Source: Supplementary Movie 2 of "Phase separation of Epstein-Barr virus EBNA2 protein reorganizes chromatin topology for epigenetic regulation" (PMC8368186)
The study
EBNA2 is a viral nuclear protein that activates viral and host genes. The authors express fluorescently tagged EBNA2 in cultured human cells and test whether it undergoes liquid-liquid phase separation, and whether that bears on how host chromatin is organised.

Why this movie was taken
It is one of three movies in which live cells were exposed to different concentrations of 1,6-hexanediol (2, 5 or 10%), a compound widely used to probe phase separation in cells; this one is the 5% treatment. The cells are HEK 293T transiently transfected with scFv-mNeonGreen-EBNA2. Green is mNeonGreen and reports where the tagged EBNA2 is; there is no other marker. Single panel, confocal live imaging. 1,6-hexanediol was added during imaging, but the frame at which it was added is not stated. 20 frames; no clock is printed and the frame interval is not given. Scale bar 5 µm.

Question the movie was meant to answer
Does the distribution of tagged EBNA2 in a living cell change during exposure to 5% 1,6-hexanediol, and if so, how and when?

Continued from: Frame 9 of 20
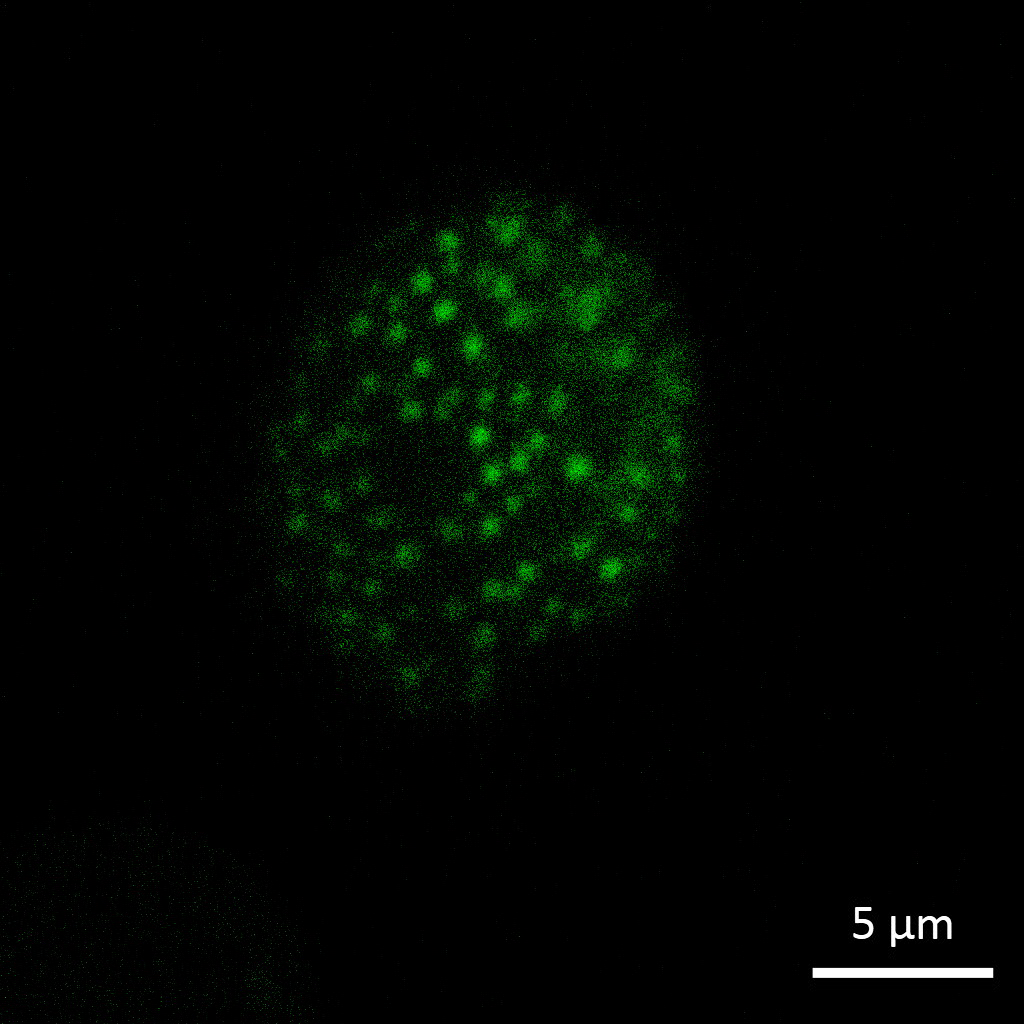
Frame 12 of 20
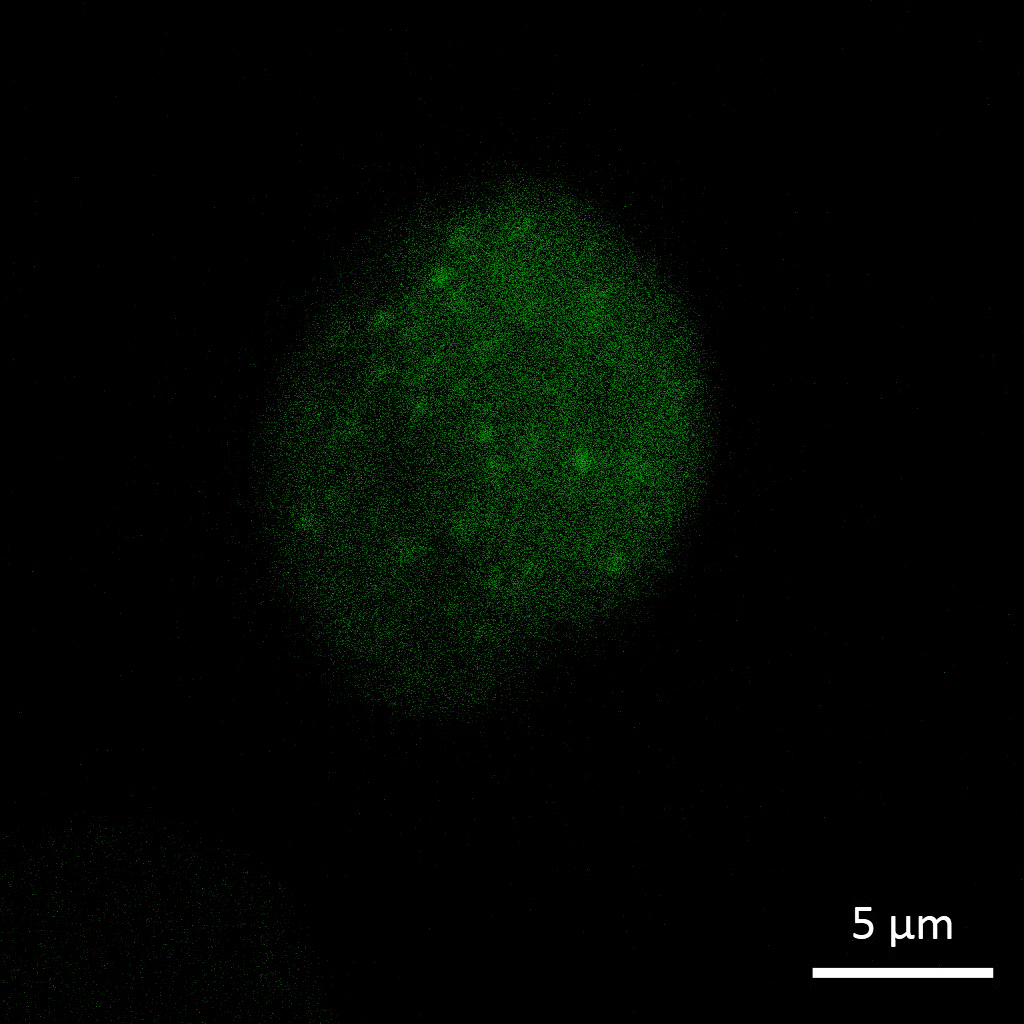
The nucleus is now releasing EBNA2 from its foci into the nucleoplasm, as expected if hexanediol breaks the weak contacts that hold the foci together. The foci fade in place and the pool rises in step: typical focus contrast falls by about 15% in the first frame of this interval, by nearly half by the second and by about 70% by the third, while the pool on the right side climbs by about 50%. This happens across the whole nucleus at once, unlike the earlier one-sided dimming.

About half of the foci still leave a faint trace at their old sites, clearest right of centre and near the upper left edge. Foci that started brighter tend to be the ones still visible, but bright and dim foci have lost a similar share of their contrast, so the remnants need not be a resistant class.

The section's total signal rises, which argues against bleaching, and remnants holding position within a clear outline argue against defocus. EBNA2 stays nuclear, and the probable nucleolus left of centre fills only partly. The outline widens slightly but stays within the range seen while the foci were intact, so it gives no evidence of swelling. Sensitivity supports weak, reversible assembly but does not prove liquid phase separation.

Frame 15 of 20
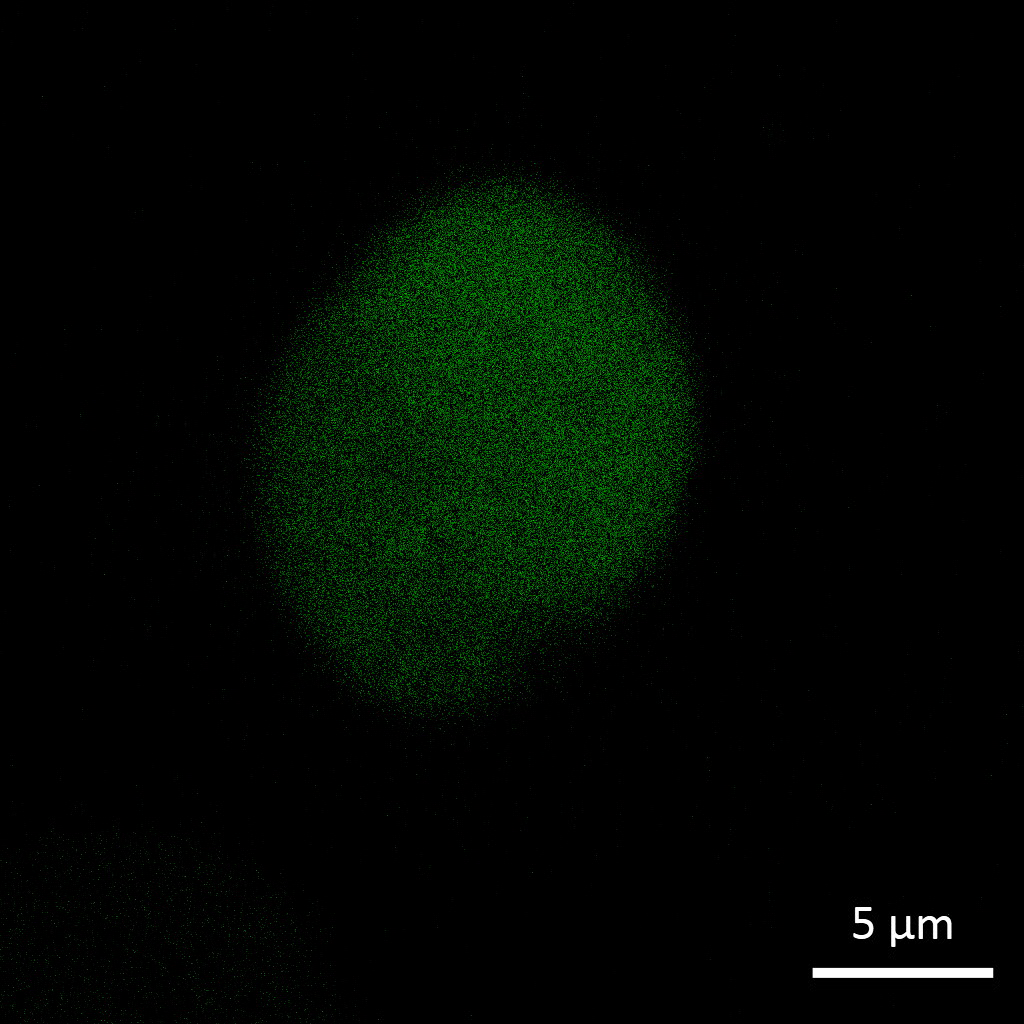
The nucleus has now lost its last EBNA2 foci, leaving the protein dispersed through the nucleoplasm. The remnants vanish within the first frame of this interval, including the bright one right of centre, and none re-form afterwards. They were the last part of one dissolution, not foci resistant to hexanediol.

A slower evening-out follows: the left side rises from a little under 60% to about 70% of the right side's signal, and the probable nucleolus left of centre becomes only a faint depression. Free protein should normally cross a nucleus within seconds, so diffusion alone would explain this only if the frames are closely spaced. The section is probably changing as well. The upper left boundary fills outward, the lateral drift has reversed, and the outline again resembles that of frames 2 to 5, when the left side was as bright as the right and the nucleolus was shallow. Loss of nucleolar exclusion is therefore not needed to explain the filling.

The outline grows only slightly, and its edge still retains EBNA2, with no visible cytoplasmic leak. The nuclear barrier appears to hold for this protein, although chromatin changes remain unseen.

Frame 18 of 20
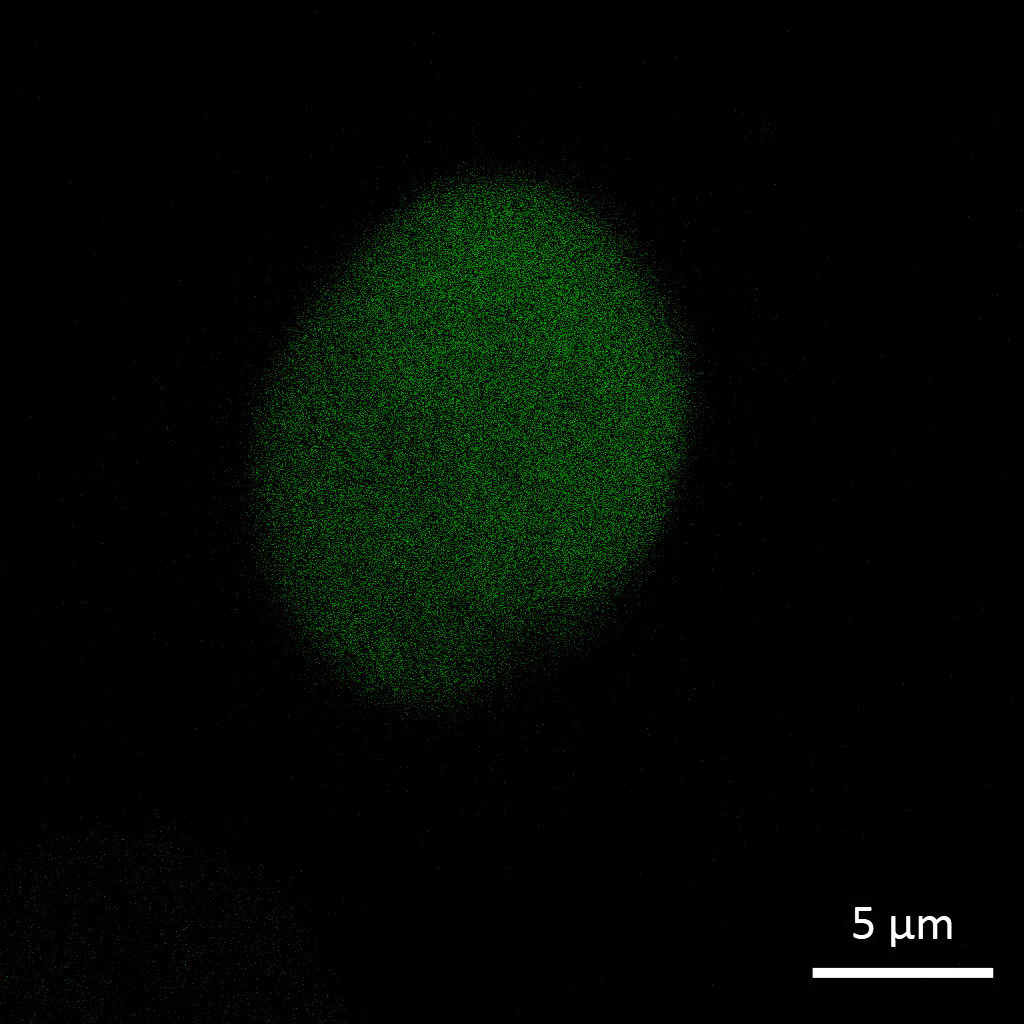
The nucleus keeps its EBNA2 fully dispersed, and no focus re-forms in any frame of this interval. If hexanediol is still present, the contacts that built the foci remain too weak to reassemble them; without a washout, the movie cannot show whether the protein could condense again.

The remaining change is slow evening-out: the left side reaches about three quarters of the right side's signal, and the depression at the probable nucleolus is barely detectable. Diffusion alone would probably have finished sooner unless frames are very closely spaced. A changing optical section is the likelier cause, because the nucleus is still moving: its right and lower edges have drawn in by about 0.1 to 0.3 µm while the left and upper edges have moved out by a similar amount. This is a shift of the whole nucleus at nearly constant area, rather than rounding or shrinkage. Weaker nucleolar exclusion remains possible but is not shown.

EBNA2 still stops at the nuclear edge, with no clear cytoplasmic rise, so the nuclear barrier continues to retain it despite the loss of foci.

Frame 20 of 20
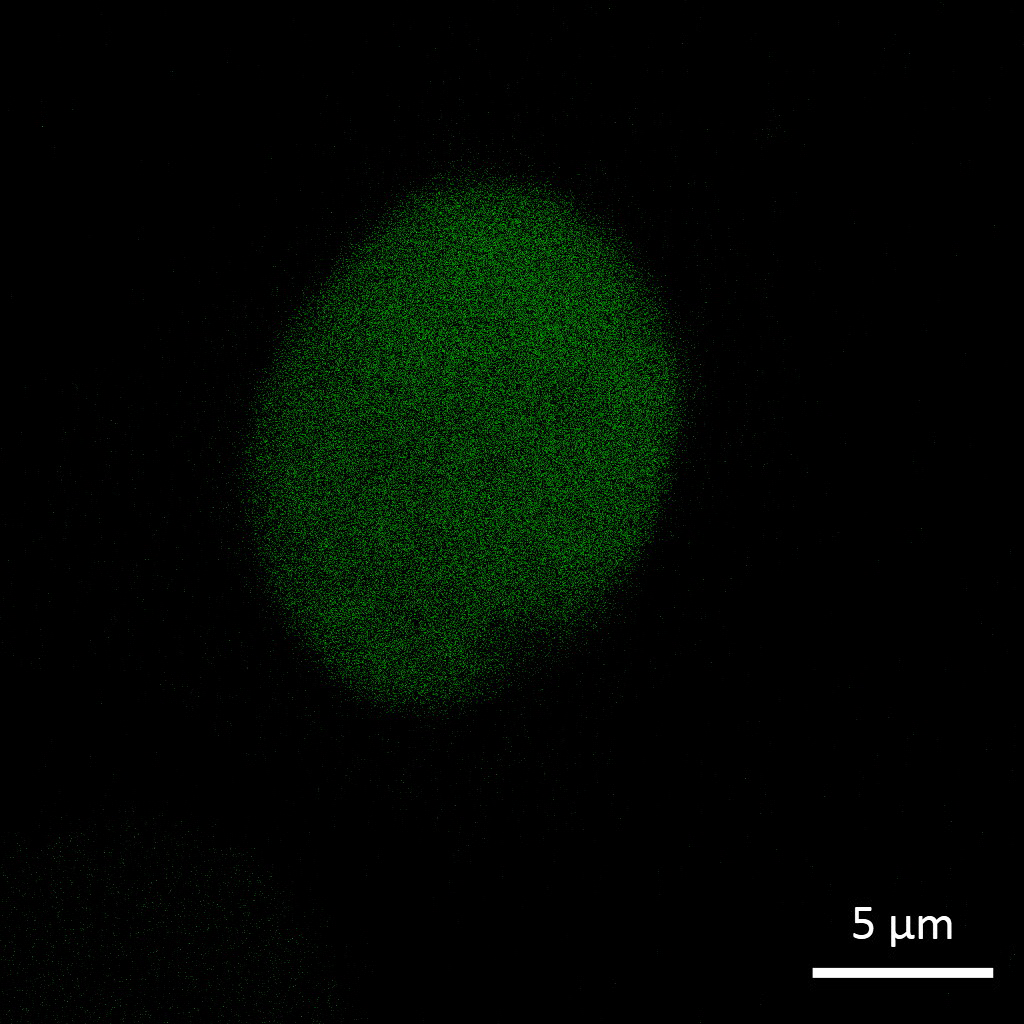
The nucleus keeps its EBNA2 fully dispersed to the end of the movie, and no focus re-forms. The left side reaches nearly 80% of the right side's signal, and the probable nucleolus can hardly be told from its surroundings. The right edge draws in by about 0.2 µm while the left edge moves out by a similar amount, so the nucleus is still drifting through the section.

A very faint haze now appears in the cytoplasm, strongest beside the left and lower edges of the nucleus. It has risen over the last two frames but is still under 1% of the nuclear signal. A little EBNA2 may be leaking out: in yeast, 5% hexanediol weakens the nuclear pore barrier (PMC10376917). The nuclear signal does not decline, so neither bleaching nor this small leak accounts for the missing foci.

Across the movie, EBNA2 foci persist while the section moves, begin to dissolve around frames 9 to 10, are mostly lost by frame 12 and are gone by frame 13. That fits hexanediol breaking weak contacts, probably among EBNA2's disordered regions and its partners. With no washout, untreated control or chromatin marker here, reversibility, liquid character and chromatin effects remain untested.

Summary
This HEK 293T nucleus concentrates EBNA2 in dozens of foci above a thin nucleoplasmic pool. From other work, disordered regions and DNA-binding partners such as RBPJ could support such assemblies (PMC3968163). The foci persist through frame 7. The changes in frames 2 to 5 are the nucleus moving through the optical section and back: frame 6 restores about nine in ten of the foci of frame 1, in the same arrangement and shifted together by about 0.35 µm. They are neither dissolution nor fusion.

In frames 7 to 9 the left side dims without a rise in its pool, probably by tilting out of focus. Release begins around frames 9 to 10. By frame 12 foci have lost about 70% of their contrast while the pool on the right has risen by about half, and by frame 13 none remain. EBNA2 then evens out until frame 20, and no foci return. It stays almost entirely nuclear, with a cytoplasmic haze below 1% of the nuclear signal in the last two frames. Hexanediol weakening many small contacts probably caused the release. Real times are unknown because the frame interval is not given.

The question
Yes: EBNA2 changes from many nuclear foci to a dispersed nuclear pool. Frames 1 and 6 show the focal state, frames 9 to 10 the probable onset, frame 12 advanced release, and frames 13 to 20 lasting dispersal. A pool rising as foci fade argues against bleaching, and remnants at old sites argue against defocus. In the companion movies foci also dissolve, gradually and with a few faint ones left at 2%, and within about three frames at 10% after more than ten stable frames, so imaging alone does not remove them.

The movie answers "whether" and "how" clearly for this cell, but "when" only partly: the order is clear, while the delay after addition is not. Cause is inferred, without an untreated control. Hexanediol sensitivity fits phase separation but does not prove it. No washout tests reversibility, and one could mislead, because in HeLa cells 5% hexanediol itself freezes chromatin motion, without recovery 90 minutes after washing (PMC7898662).

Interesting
Foci keep their relative arrangement between frames 1 and 6 to within about 0.1 µm. They may be tethered to chromatin or a nuclear scaffold, or confined by crowded chromatin. I am confident of the arrangement, but not of its cause. Three-dimensional tracking with labelled chromatin or RBPJ, and an RBPJ-binding mutant, would test it.

About half of the foci are still faintly visible at frame 12. These tend to be the ones that began brighter, while bright and dim foci lose a similar share of their contrast, so one common release rate is the simplest reading and no resistant class is needed. Confidence is moderate, because focus affects brightness. Volumetric imaging of dissolution times, with FRAP beforehand, would test it.

The probable nucleolus seems to fill after the foci dissolve, but this is probably mostly a changed section: the late outline resembles that of frames 2 to 5, when the nucleolus was also shallow. At 2% and 10% hexanediol, dark nucleolus-like areas remain at about 40% of their surroundings after most or all foci have dissolved, so nucleolar exclusion can survive the drug. The faint late haze around this nucleus, and a stronger one late at 10%, suggest that nuclear retention may fail after the foci are gone. Confidence is moderate for the nucleolus and low for the leak at 5%. A nucleolar marker, z-stacks and a free nuclear fluorescent protein would test both.

